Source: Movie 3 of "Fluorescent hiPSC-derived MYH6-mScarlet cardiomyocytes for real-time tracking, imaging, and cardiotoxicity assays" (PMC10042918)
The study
The authors use CRISPR-Cas9 to knock the red fluorescent protein mScarlet into the cardiac myosin gene MYH6 of a human induced pluripotent stem cell line, differentiate it into cardiomyocytes, and test the cells as a live-imaging tool, including for cultures on biomaterials and for cardiotoxic drugs.

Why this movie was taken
It is the vehicle control (labelled in the frames; DMSO, no drug) for a companion movie of cells treated with doxorubicin. Red is mScarlet, made in cardiomyocytes under control of the MYH6 gene; cells that do not express it are dark. One field in a single panel, by time-lapse fluorescence microscopy at 37 °C. The printed clock runs from 0 to 120 hours over 41 frames, so about 3 h per frame if evenly spaced. No scale bar is visible and the scale is not stated; whether the culture is 2D or 3D is not stated for this movie.

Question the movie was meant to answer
How do the mScarlet signal and the appearance of the reporter cardiomyocytes behave over 120 h in vehicle without drug?

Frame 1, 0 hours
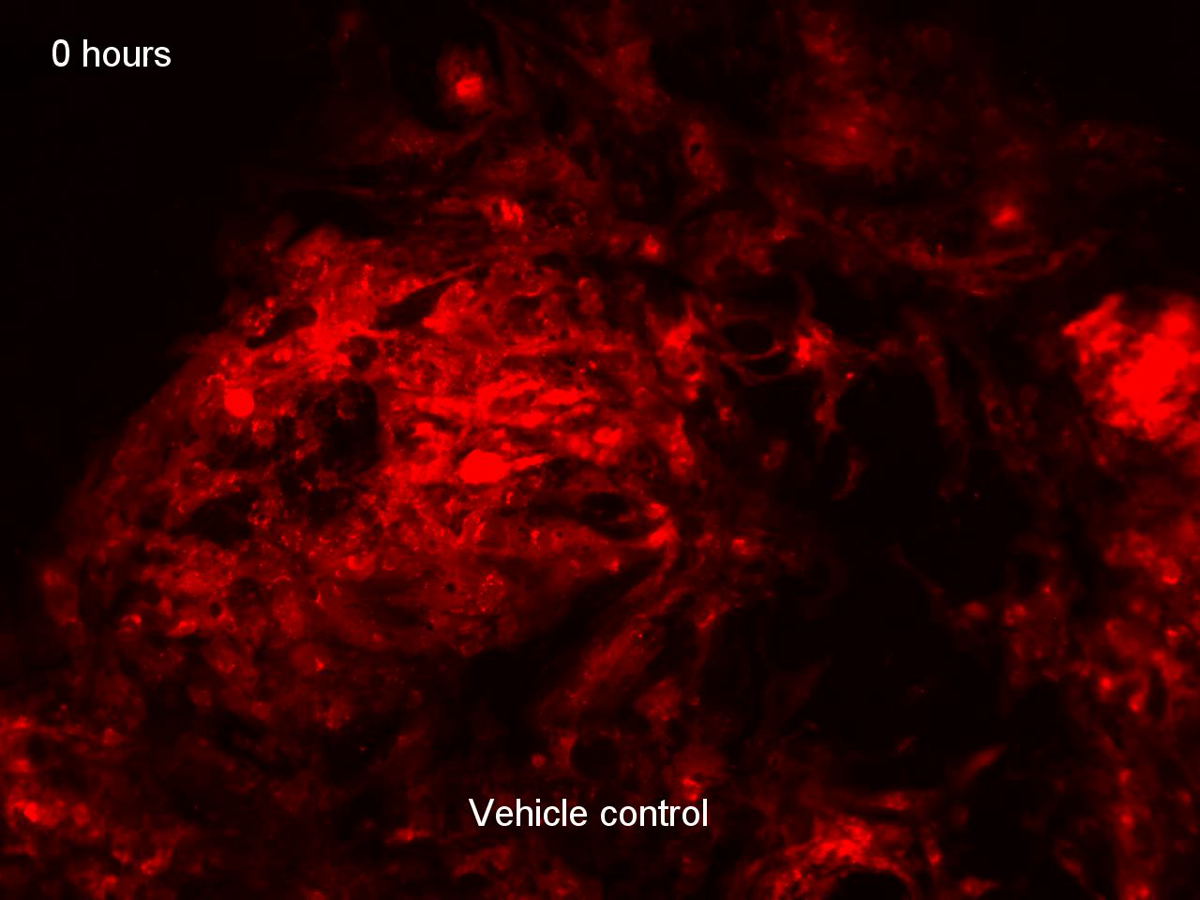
Cardiomyocytes derived from human iPSCs are expressing the MYH6 gene, so they have already committed to a cardiac fate and accumulated mScarlet before the time course begins. MYH6 encodes alpha-myosin heavy chain, a motor of the sarcomere. In such cultures generally, electrically coupled cardiomyocytes beat spontaneously and consume much ATP, and they divide little, so lost cells are poorly replaced. The reporter's brightness reflects synthesis balanced against slow protein turnover, plus how many cells are stacked in the light path. It therefore reports cardiac identity and cell persistence, not contraction, which frames about 3 h apart cannot follow.

This vehicle run asks how much the population changes without drug, the baseline for judging doxorubicin, which in other work damages DNA and mitochondria.

At 0 h the cardiomyocytes form a dense, uneven network. One broad mound holds closely packed cells, many elongated and locally aligned, and thinner strands link it to neighbouring clusters. Brightness varies widely between cells, probably from differences in MYH6 expression and tissue thickness. Dark gaps could be bare substrate or non-expressing cells such as fibroblast-like cells; this channel cannot distinguish them. A few compact, very bright rounded bodies may be thick or rounded-up cells, but one frame cannot show whether they are dying.

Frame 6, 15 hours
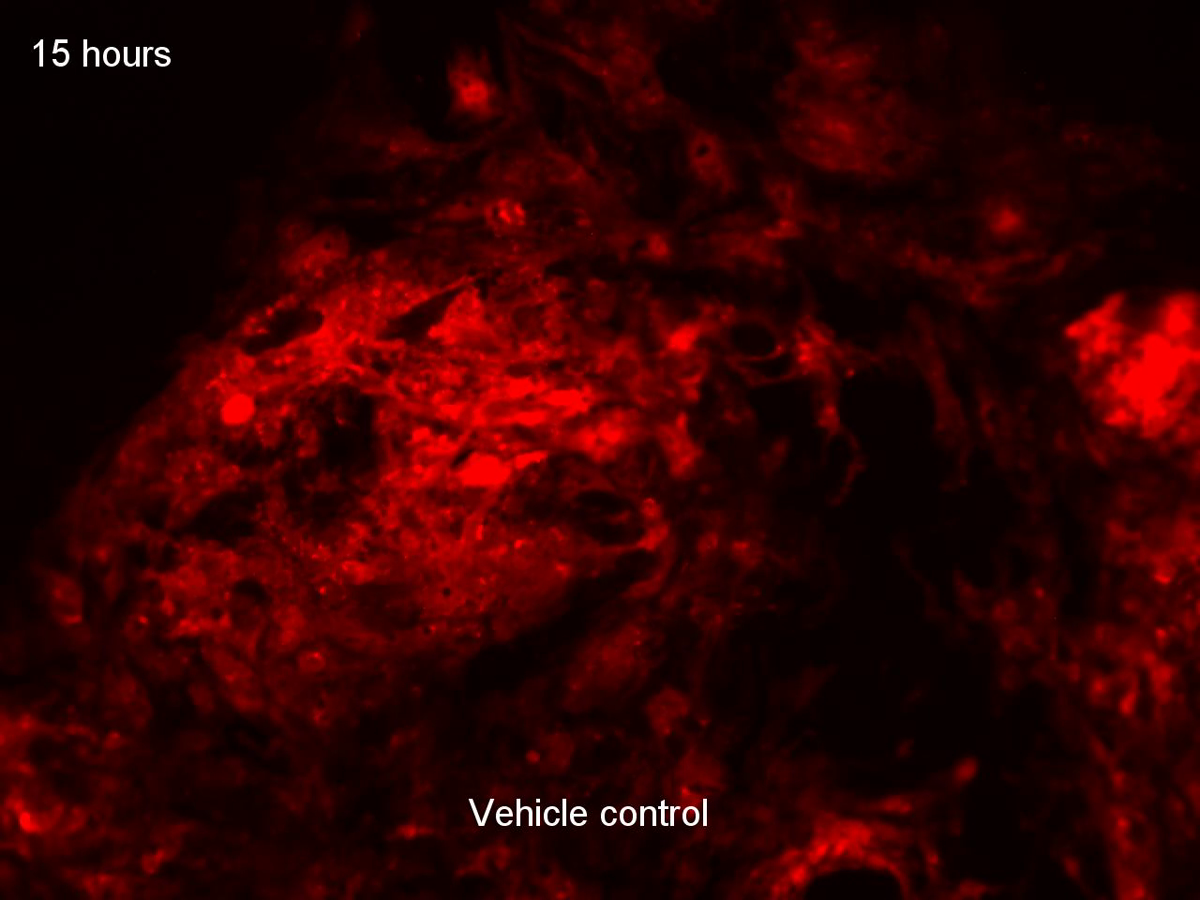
The cardiomyocytes hold their network largely intact through the first 15 h in vehicle, with most cells keeping their place and their mScarlet. The aligned cells in the mound's core, the neighbouring bright cluster and many of the thin strands are still recognisable. Signal and fine detail drop once, between 0 and 3 h, by about 5% at every brightness level, then the signal stays level. Such a uniform step points to focus or illumination rather than biology, so reporter synthesis is probably keeping pace with turnover, and no widespread cell loss is visible.

The compact bright bodies noted earlier persist without fragmenting. Because apoptotic cells usually break up within hours, this makes them more likely to be thick, strongly expressing living cells, though persistence alone does not prove viability.

Real change is gradual and mostly at the margins. The mound's upper flank draws in slightly, and the fibrous band along its lower edge broadens while gaps there shift in shape. Cells probably adjust their adhesions and pull on neighbours through actomyosin tension, perhaps with unlabelled cells contributing.

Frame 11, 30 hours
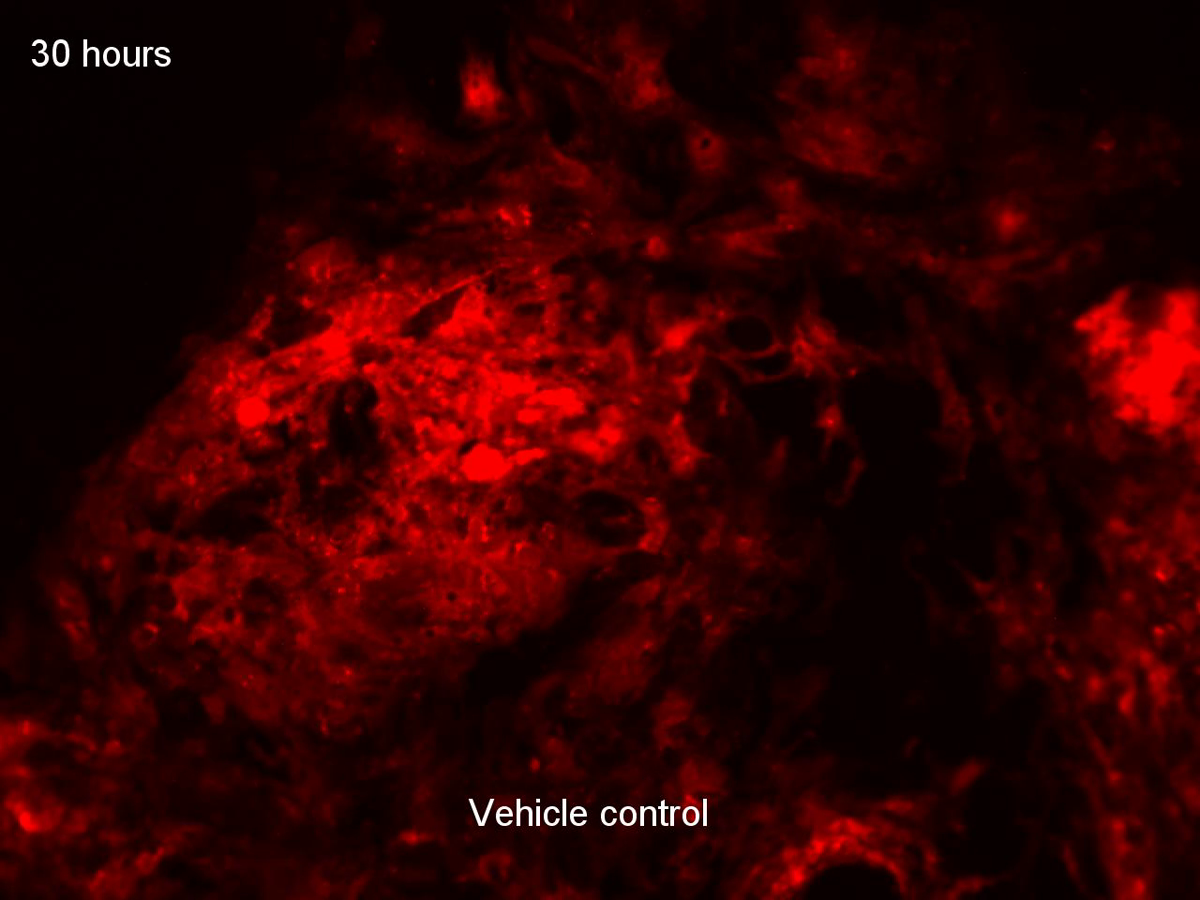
The cardiomyocyte mound is slowly compacting while keeping its mScarlet. The rounded bright cell on its outer flank moves inward, mostly before 24 h, while the large bright cell in the core stays put, so this is local tissue movement rather than stage drift. The flank follows, and the dark gap between them narrows. Probably adherent cells are pulling on one another through actomyosin and cell junctions, with beating adding tension and any unlabelled stromal cells possibly helping; this channel cannot separate these contributions.

The pull is uneven. The core's elongated cells look more clumped, and some gaps sharpen or change shape instead of closing, as expected where tension thins the bridges between cells.

The core and neighbouring cluster remain bright, so reporter synthesis is probably still keeping up; denser packing could also help maintain the signal. Some cells along the lower margin lose their outlines, through flattening, loss or defocus. The compact bright cells are still intact at 30 h, further weakening apoptosis as their explanation.

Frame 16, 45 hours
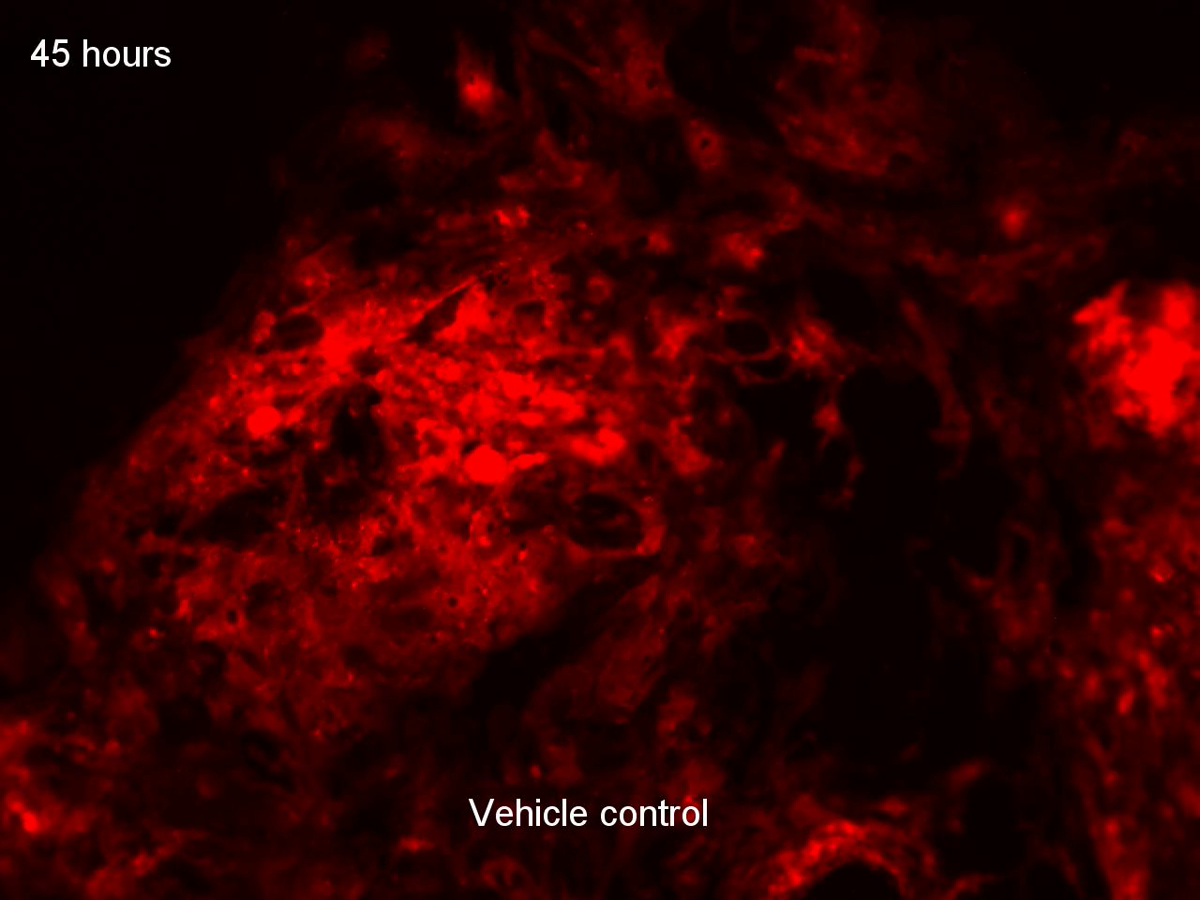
The cardiomyocyte network keeps contracting slowly, without losing its overall architecture or its mScarlet. The rounded bright cell on the mound's outer flank creeps a little further inward while the large core cell barely moves, so the pull inside the tissue continues, but gently. The dark gap between them persists, suggesting that tension is redistributed more than gaps are closed.

Near the flank, an irregular gap becomes a smoother oval rimmed by cells, and the large void beside the mound also gains a rounder edge. Tension along connected cells would produce such smooth borders, although unlabelled cells could occupy these spaces. An elongated cell above the mound now looks more compact, probably because it has retracted or turned on end.

The core and neighbouring cluster stay bright, with no widespread fragmentation. Cell outlines reappear in the band below the mound, so their earlier blurring was more likely defocus or flattening than cell loss.

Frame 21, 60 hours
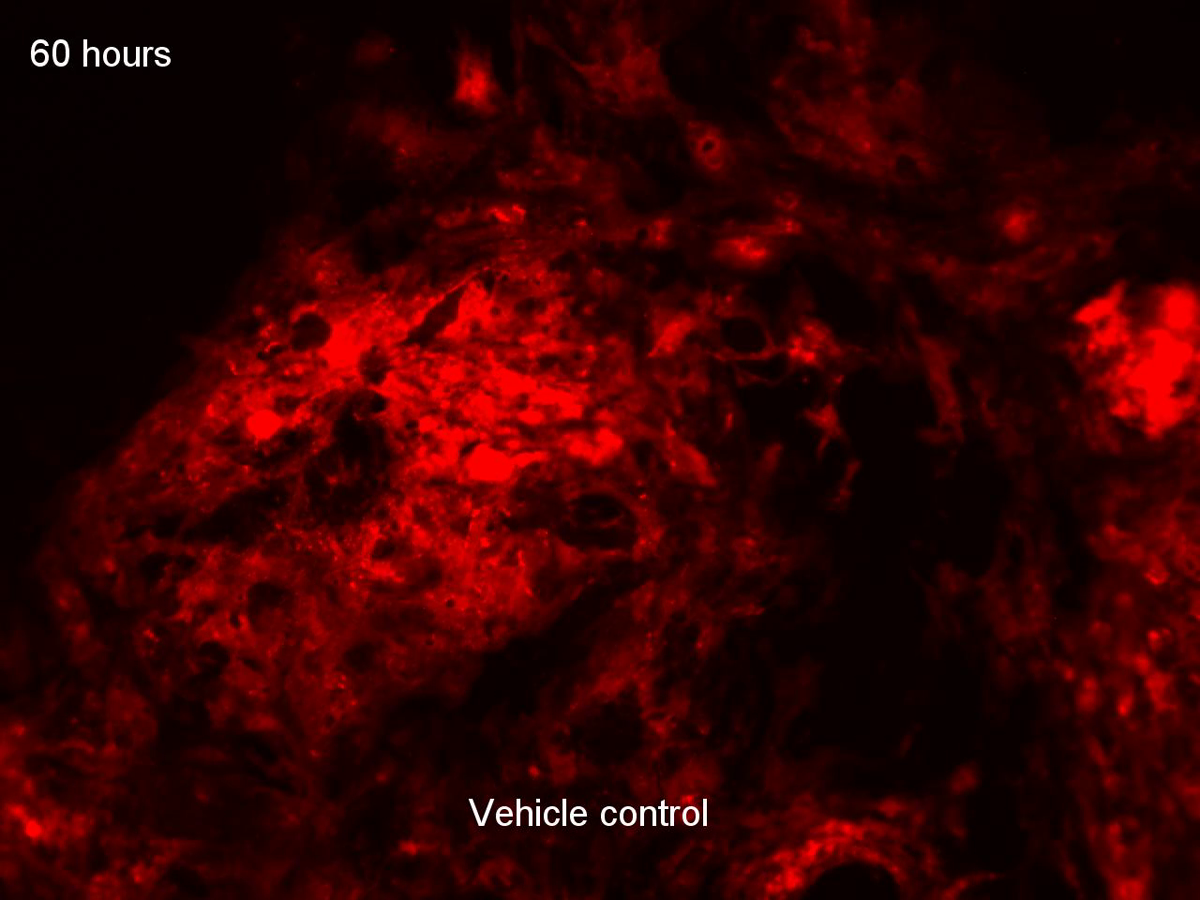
The cardiomyocyte network has nearly stopped drawing inward and is now remodelling locally, with the mScarlet-rich core intact. The flank cell and the large core cell barely change their spacing, so pulling forces and adhesion are probably close to balance there. The mound's lower flank even starts to spread outward again, so cells at its edge probably crawl or flatten onto free substrate once the inward pull eases.

Gaps continue to round up: the oval one near the flank becomes almost circular, a round dark spot beside the bright patch next to it becomes clearer by about 54 h, and others open in the lower mound. Tension around a rim would round a gap, but fluid-filled spaces or unlabelled cells pressed into the tissue would look similar.

The band below the mound loses its broad, fibrous sheet and becomes thin strands around darker spaces, probably because cells retracted or thinned, though some loss or a change in depth remains possible.

The dimmer lower mound has brightened slowly, by about 5% in this interval and 25% since 3 h, while the core has gained less. Reporter accumulation, thickening or cells entering the light path would all do this, and none of them suggests loss of MYH6-expressing cells.

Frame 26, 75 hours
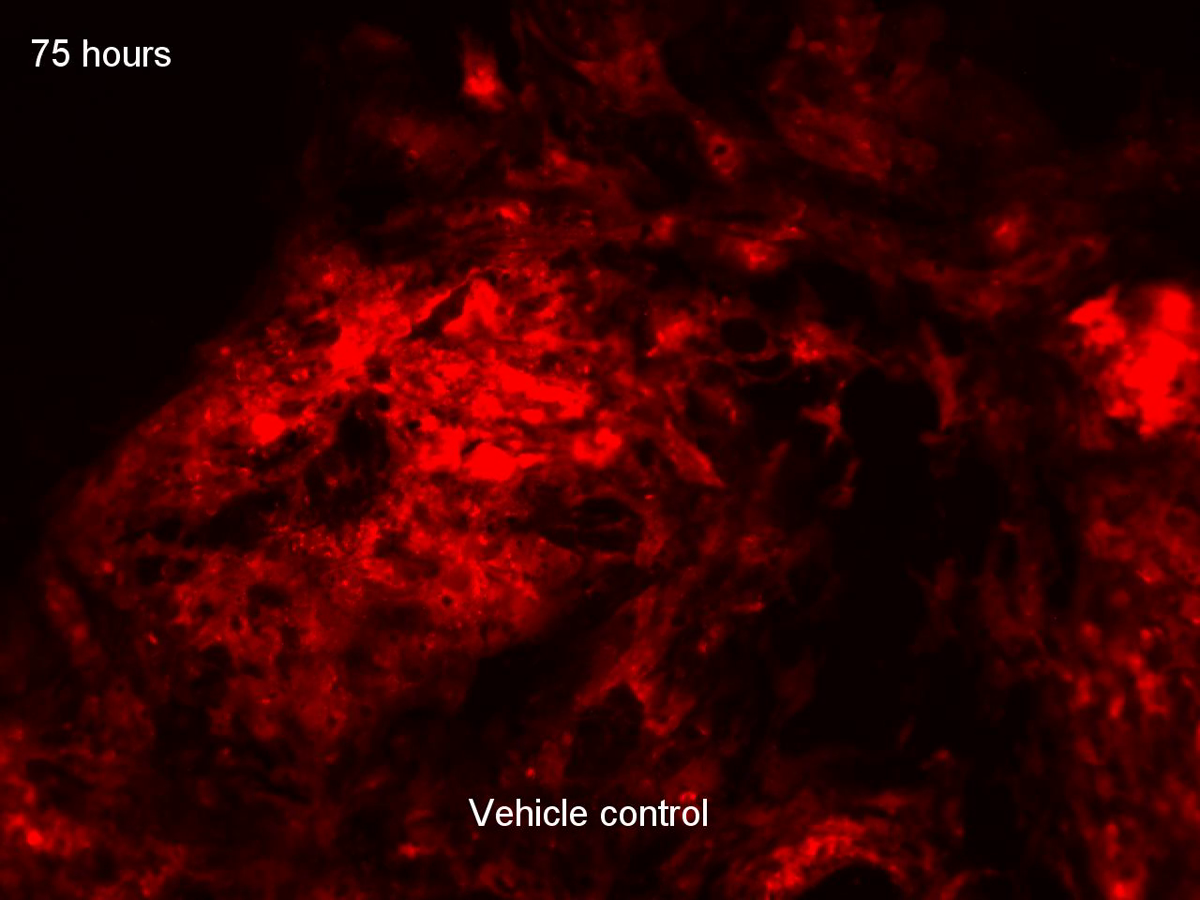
The cardiomyocytes begin to close some of the small gaps inside the mound while the tissue as a whole stays in place. The gap near the flank that had rounded up stays open to about 72 h and by 75 h is flattening into a slot crossed by a bright process. The round spot beside the bright patch gets smaller over the same hours, and several lower-mound gaps fill in. Rounding followed by flattening fits contraction around a rim, but a neighbour spreading in, or an unlabelled cell or fluid leaving, could do the same; the process reaching across favours spreading.

The opposite happens at the mound's inner lower edge, where the two-lobed void merges from about 69 h into a longer dark slit crossed by thin strands. Cells there have probably thinned or detached under tension. Below it, strands sharpen into taut-looking points around a void. The wide cell-free space beyond shrinks by about 7% as cells along its borders extend into it, so pulling and spreading go on side by side.

The flank and large core cells hold their spacing, supporting the near-balance of forces seen by 60 h. The core and neighbouring cluster keep their mScarlet. A cell beside the closing gap turns grainy, which may be stress or debris but is not clear evidence of death.

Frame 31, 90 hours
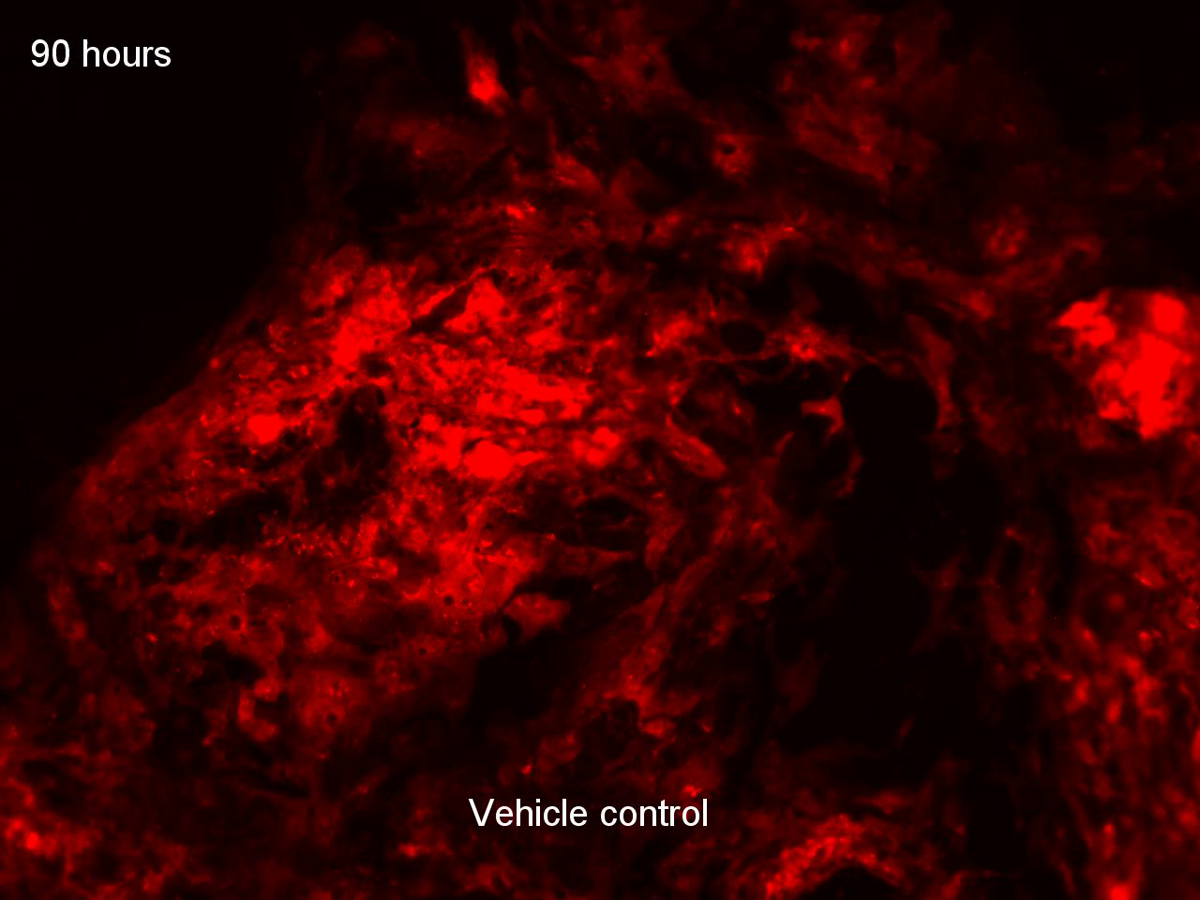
Cardiomyocytes at the mound's inner lower edge suddenly recoil, a faster change than the slow creep seen so far. At 78 h this edge is still a smooth sheet. By 81 h a notch opens beside a brighter patch, and by 84 h the patch has shrunk into a compact, spiky body, one or a few cells, with a dark gap separating much of it from the mound by 87 h. Adhesions there probably failed under stored tension, leaving the spikes at remaining attachments. The brightening fits mScarlet concentrated in a shorter, thicker cell better than new synthesis.

By 90 h the body is broader and dimmer, suggesting partial respreading. It has not fragmented, so retraction explains it better than death. A second break follows between 84 and 87 h in the lower mound, where a bright compact body appears beside newly opened dark gaps, the same signature of recoil.

Meanwhile the gap near the flank goes from a slot to almost closed between 81 and 90 h, and the lower flank advances outward, reaching about one cell width beyond its most drawn-in position. The flank and large core cells stay in place and the core keeps its mScarlet, so overall stability hides local failure and local spreading, both without drug.

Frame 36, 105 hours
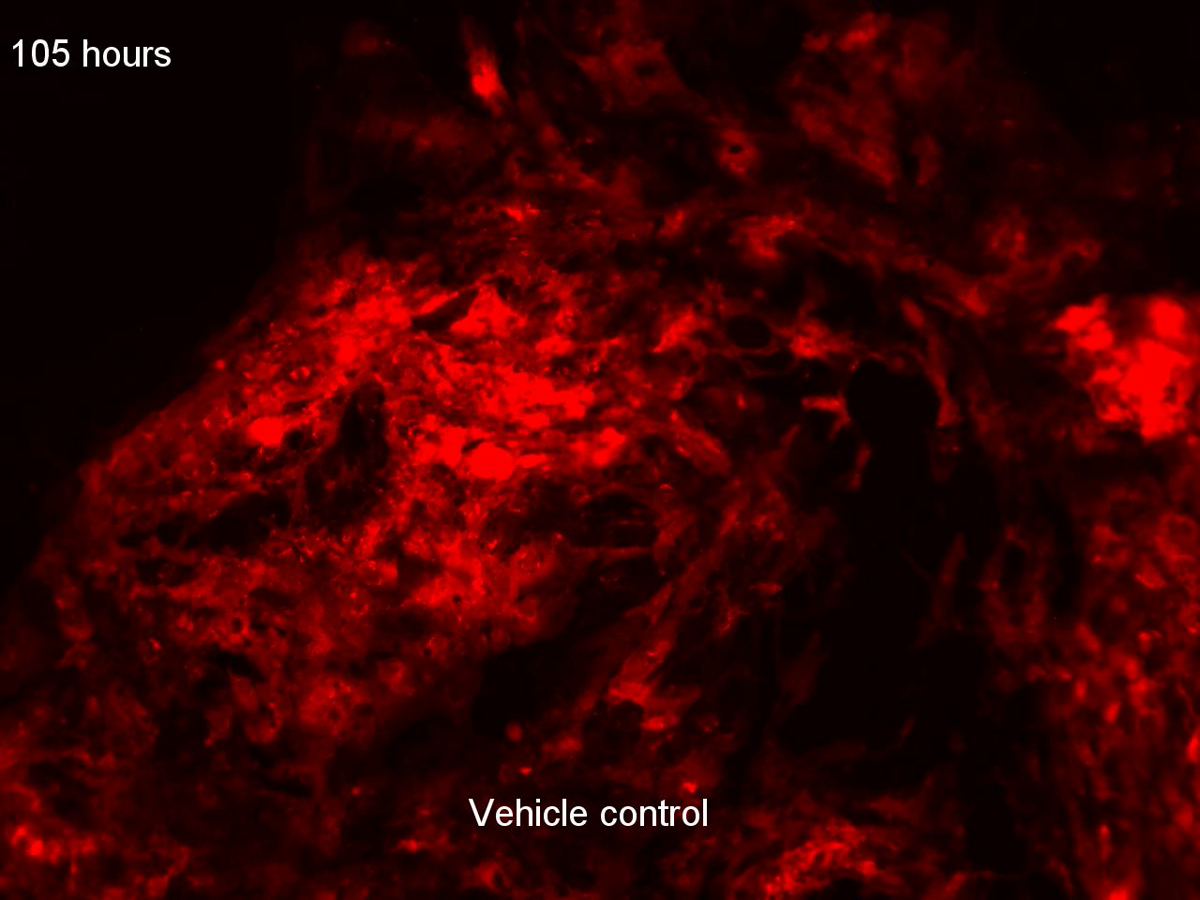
The cardiomyocytes at the mound's inner lower edge largely repair one of the two local breaks. The recoiled patch spreads back against the tissue and the gap on its outer side fills by 93 h, but a dark cleft still separates it from the mound at 96 h and fades only by about 99-102 h. The seam stays dimmer than before the break, so the rejoined tissue is probably thinner. Spreading probably requires new adhesions and actin remodelling, so this recovery strengthens the case for reversible retraction over death. Neighbours extending across may have helped, and the frames cannot show whether junctions or electrical coupling were restored.

The second break, in the lower mound, does not heal. Its bright body dims and spreads into curved cells, but the dark gap beside it remains open as an arc to 105 h. The cells there may lack a neighbour to grip or a route to respread, or some may have been lost.

Remodelling continues elsewhere: the space beneath the core stays open, crossed by fine strands, and the long gap near the flank enlarges as surrounding cells probably draw back. The large core cell, flank cell and neighbouring cluster hold their positions and mScarlet, so the loss of brightness in the lower mound's recoiled cells fits flattening more than a general loss of MYH6 reporter expression.

